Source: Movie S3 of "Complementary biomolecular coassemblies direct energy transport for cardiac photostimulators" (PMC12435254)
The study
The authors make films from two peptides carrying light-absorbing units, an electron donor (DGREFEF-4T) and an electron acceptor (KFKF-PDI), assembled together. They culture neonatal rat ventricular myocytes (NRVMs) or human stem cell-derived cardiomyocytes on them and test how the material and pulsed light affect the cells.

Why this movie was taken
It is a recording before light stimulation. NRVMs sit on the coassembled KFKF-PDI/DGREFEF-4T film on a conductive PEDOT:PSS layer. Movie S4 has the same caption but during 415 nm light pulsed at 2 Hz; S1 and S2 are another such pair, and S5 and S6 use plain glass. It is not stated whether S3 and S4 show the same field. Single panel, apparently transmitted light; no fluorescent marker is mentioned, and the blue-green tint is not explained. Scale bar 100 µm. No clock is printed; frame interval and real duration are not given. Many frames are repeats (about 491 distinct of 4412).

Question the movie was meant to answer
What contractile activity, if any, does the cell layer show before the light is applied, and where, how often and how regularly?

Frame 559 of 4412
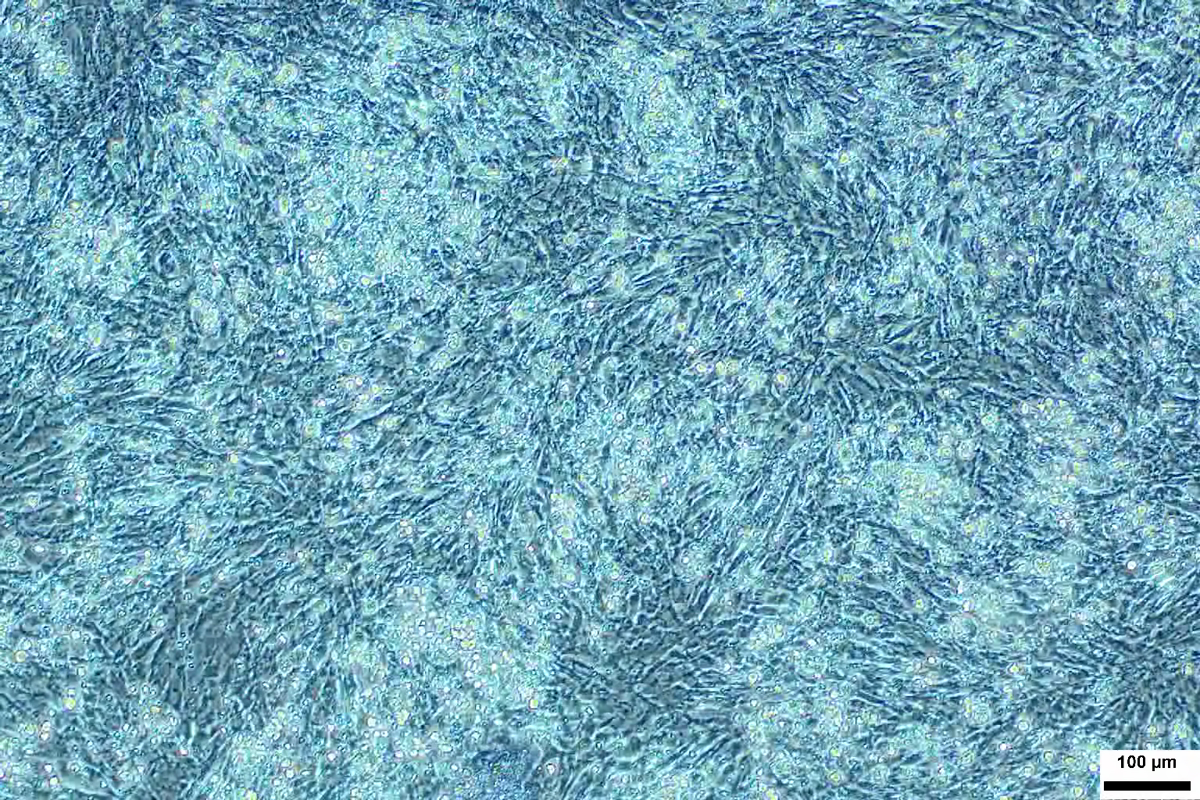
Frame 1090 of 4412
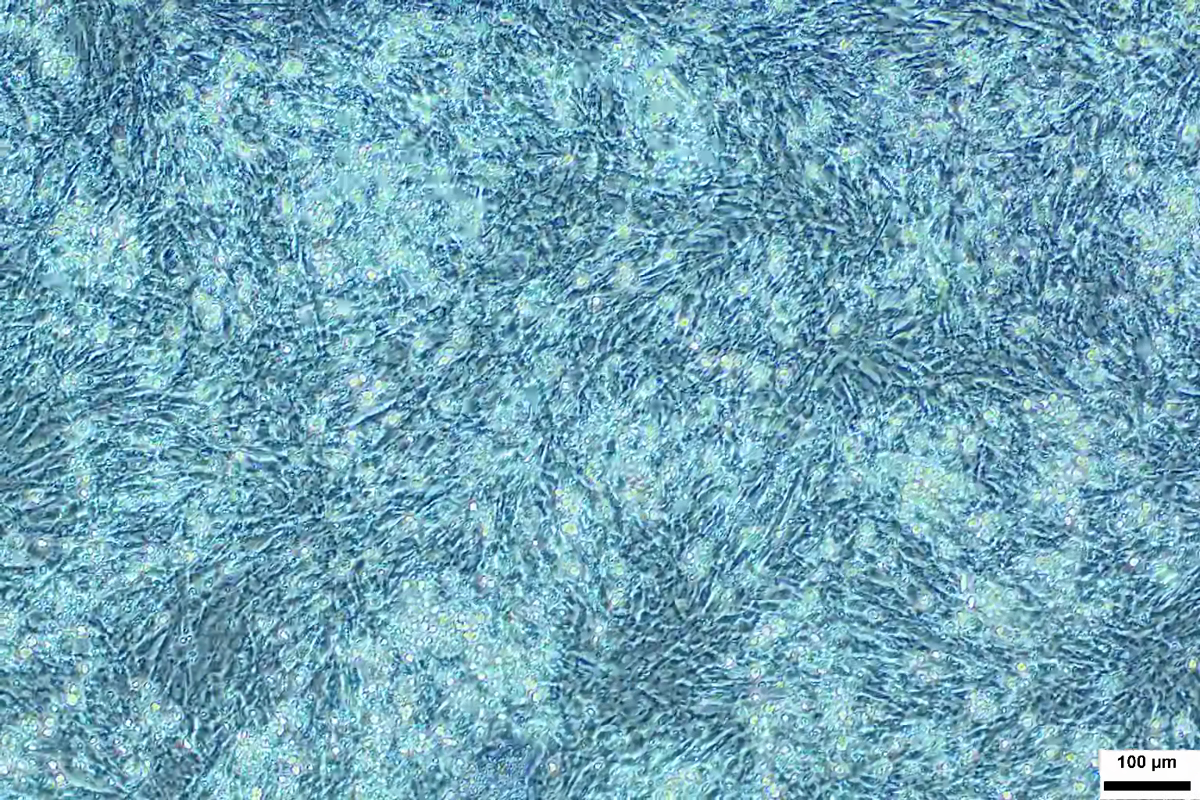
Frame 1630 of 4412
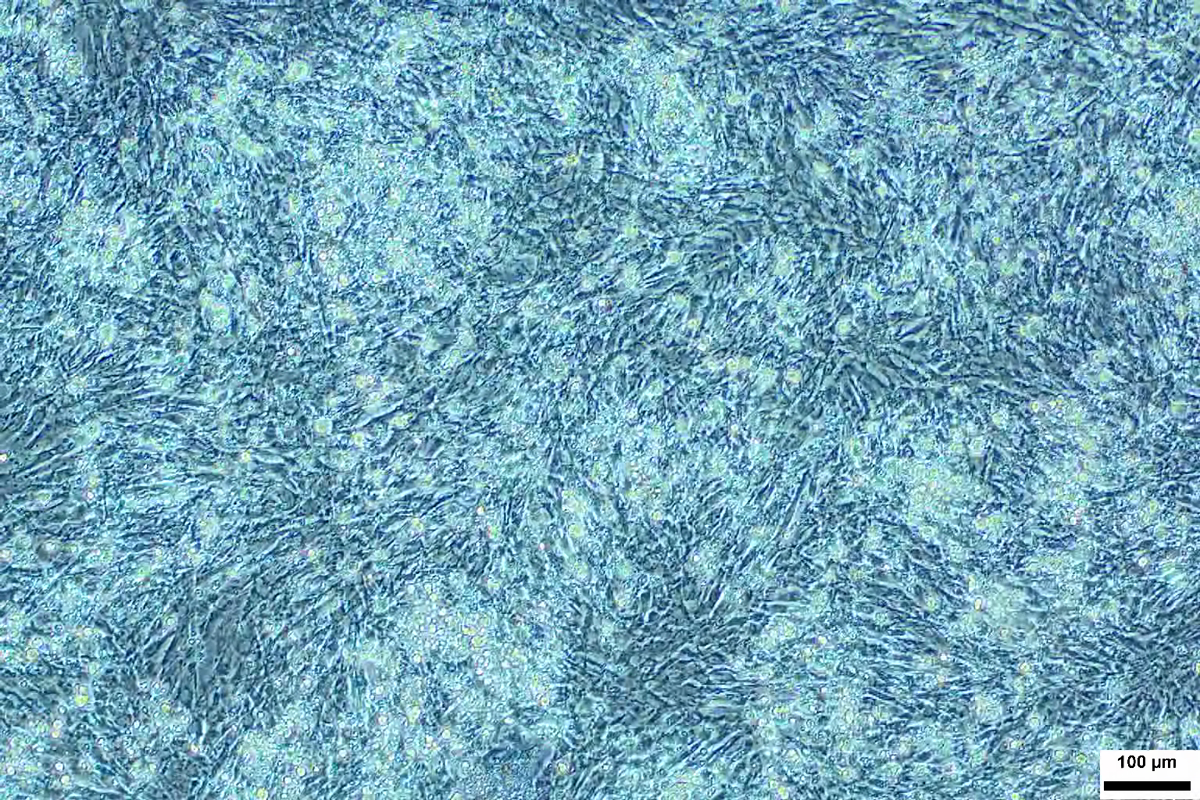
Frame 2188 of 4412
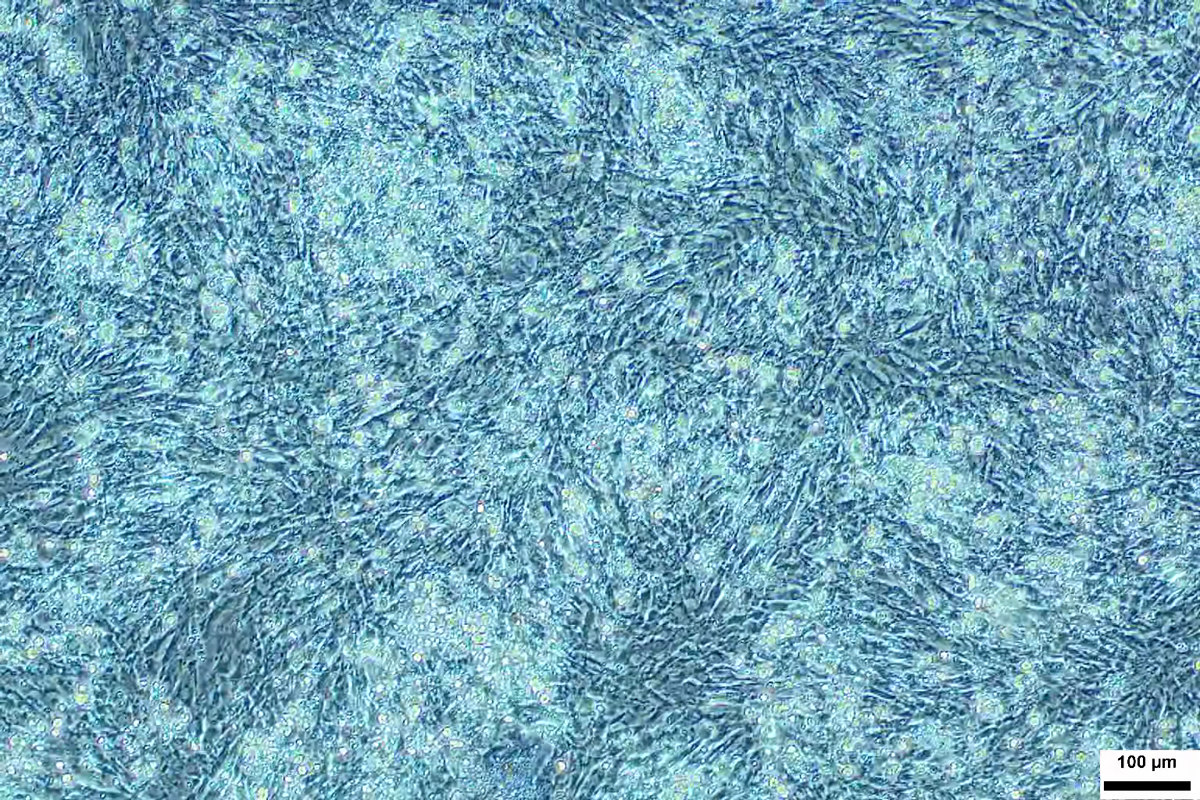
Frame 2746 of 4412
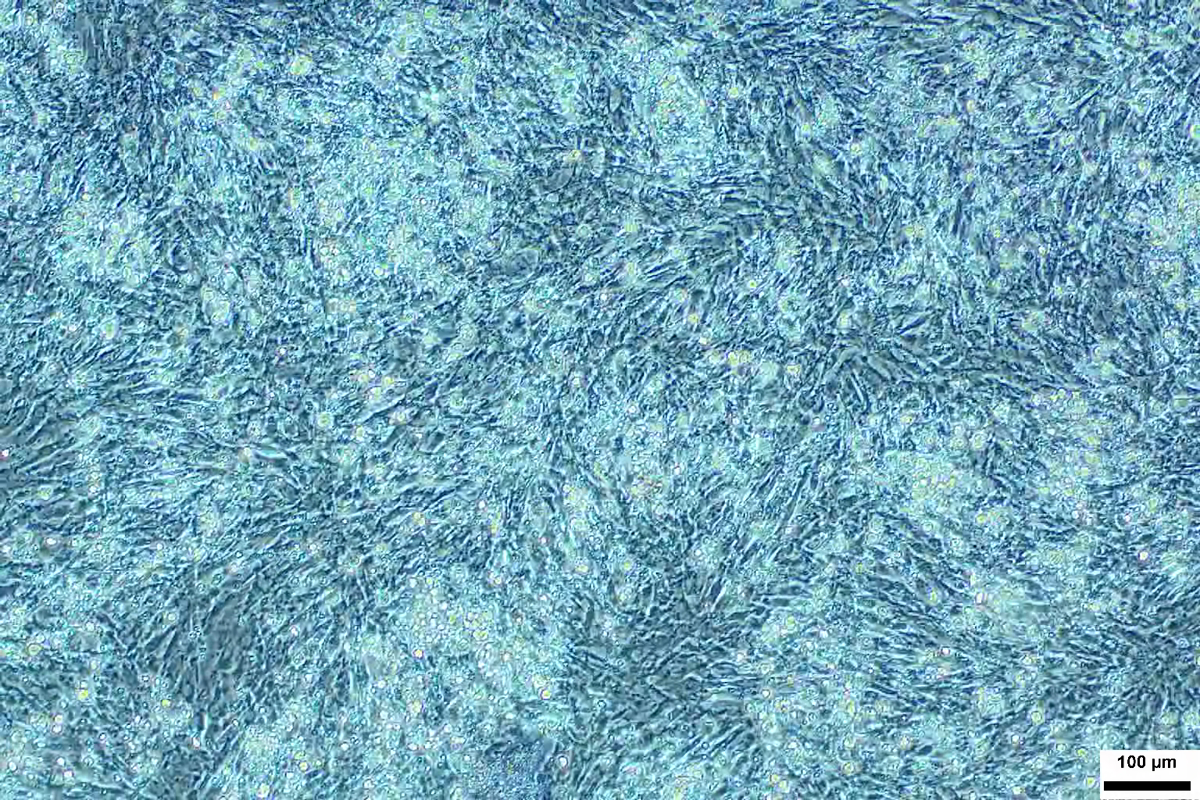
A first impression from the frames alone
Sustained weak phase between strong beats within one bout. The notes report a strong beat near frame 1681, then about 120 frames of movements at roughly a quarter size with the usual spatial pattern, then strong beats again. A new image appears only about every nine frames, so this phase spans about 13 distinct images. Missing every peak by chance that many times seems unlikely unless the beat period is close to a simple multiple of the image interval. Otherwise the sheet may truly shorten less. One possibility is rapid re-entry, in which cells have no time to relax or refill their calcium stores, so small partly fused twitches replace full ones until the rhythm slows. Partial recruitment is another.

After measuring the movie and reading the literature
Apparent weak beats are probably a sampling illusion
One run of seemingly feeble heart-sheet beats is probably an illusion made by looking at a nearly regular beat only about twice per cycle, although images between the ones I could see are needed to prove it.

The test that would settle this could not be run: I had every eighth frame only, and the images between them were not available. What follows is therefore the best-supported reading of one event, in 1 of 9 bouts.

Before light is applied, this rat heart-cell sheet is mostly still and contracts in bouts. In one, a strong beat near frame 1681 is followed by 14 decoded images of small movement, then by strong beats from 1801. The first reader raised weakened, partly fused twitches as one possibility.

The low run is real in the decoded images. After stage drift was removed, the main movement score falls from 13.1 to between 2.0 and 6.8 and returns to 14.4, far above resting noise. But it is not a train of equal small beats. Read alternately, the images make two smooth series, and one climbs 3.3, 3.4, 3.6, 4.1, 4.7, 6.8, 14.4 straight into the next full beat. That is what a nearly regular beat looks like when seen about twice per cycle, with the viewing moment sliding slowly along it. Folded on one period near 15 frames the stretch becomes a single hump, better than any of 200 shuffles, even with the strong images left out. The baseline is no higher than around the following strong beats, which speaks against fused twitches. A fixed nine-frame image interval is refuted at all nine offsets for the decoded frames.

Several results go against a simple account. Only 2 of 9 whole bouts fold on one period, 1 of 9 if no baseline is removed, and 2 of 20 other windows, about the chance rate. The rhythm is mostly irregular. Folding would also accept slowly growing alternation of beat size. Frame 1697 does not fit. Spatial patterns do not separate relaxation from partial recruitment. Movie S2 shows that the folding works on steady beating (7 of 7 windows), but its later slow waves may be real and I no longer count them as proof.

Timing is inferred. Flashes stated at 2 Hz recur every 88 frames in the lit movies; if undersampled at about 14.7 frames per second, the beat lasts about 1.1 s, ordinary for these cells.

The paper calls such cells noncontracting or arrhythmic and, in the text and figures I read, plots no S3 contraction. Aliasing of heart motion is known, as is bursting in such layers. I judge a sampling artefact about 75% likely; the mechanism of any true weakening is untested.

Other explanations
1. Slowly growing true alternans or small alternate beats, about 8%. For: passes the folding test equally. Against: needs a beat locked near the sampling step, and the high series accelerates like a beat limb (inference).
2. Fast, partly fused small twitches (re-entry), about 8%. For: raised baseline within bouts; re-entry is known in such layers (PMC4452796). Against: baseline is not higher in the weak run. Rate cannot be read at this sampling, so not excluded.
3. Partial recruitment, about 8%. For: weak images are not a scaled peak (0.77 against a reliability ceiling of 0.92). Against: partial images elsewhere are similar (0.76-0.87). Not excluded.
4. Codec, drift or repeated-frame artefact, about 1%: drift removed, quiescent noise small.

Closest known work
Nearest, opened at passages: PMC7720908, aliasing in microscopy of the beating zebrafish heart, with the warning that strobed motion cannot be trusted. Same: periodic heart motion misrepresented by slow sampling. Differs: organism, and a correction method rather than a mistaken beat size. Nothing of principle is left as new.
PMC4452796 (opened at passages): neonatal rat cardiomyocyte monolayers with re-entry (255 ms period in its example) and pauses between bursts of faster beats. Differs: calcium activity, no weak phase within a bout in the passages read.
PMC3984432 (opened at passages): video motion analysis of single human cardiomyocytes at 30-50 images/s.
PMC9855423 (opening of abstract only): atrial calcium alternans.
PMC21500 could not be opened.

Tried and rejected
Raw displacement without alignment: dominated by stage drift. A hand-set baseline for folding: replaced by none or a straight line. Folding all 9 bouts: 2 or 1 succeed. Spatial comparison with relaxation tails: does not discriminate. Frames between decoded ones: viewer returns the nearest decoded frame. A clock from the flashes: ambiguous. Earlier use of the S2 slow waves as proof of aliasing: withdrawn, they may be real.

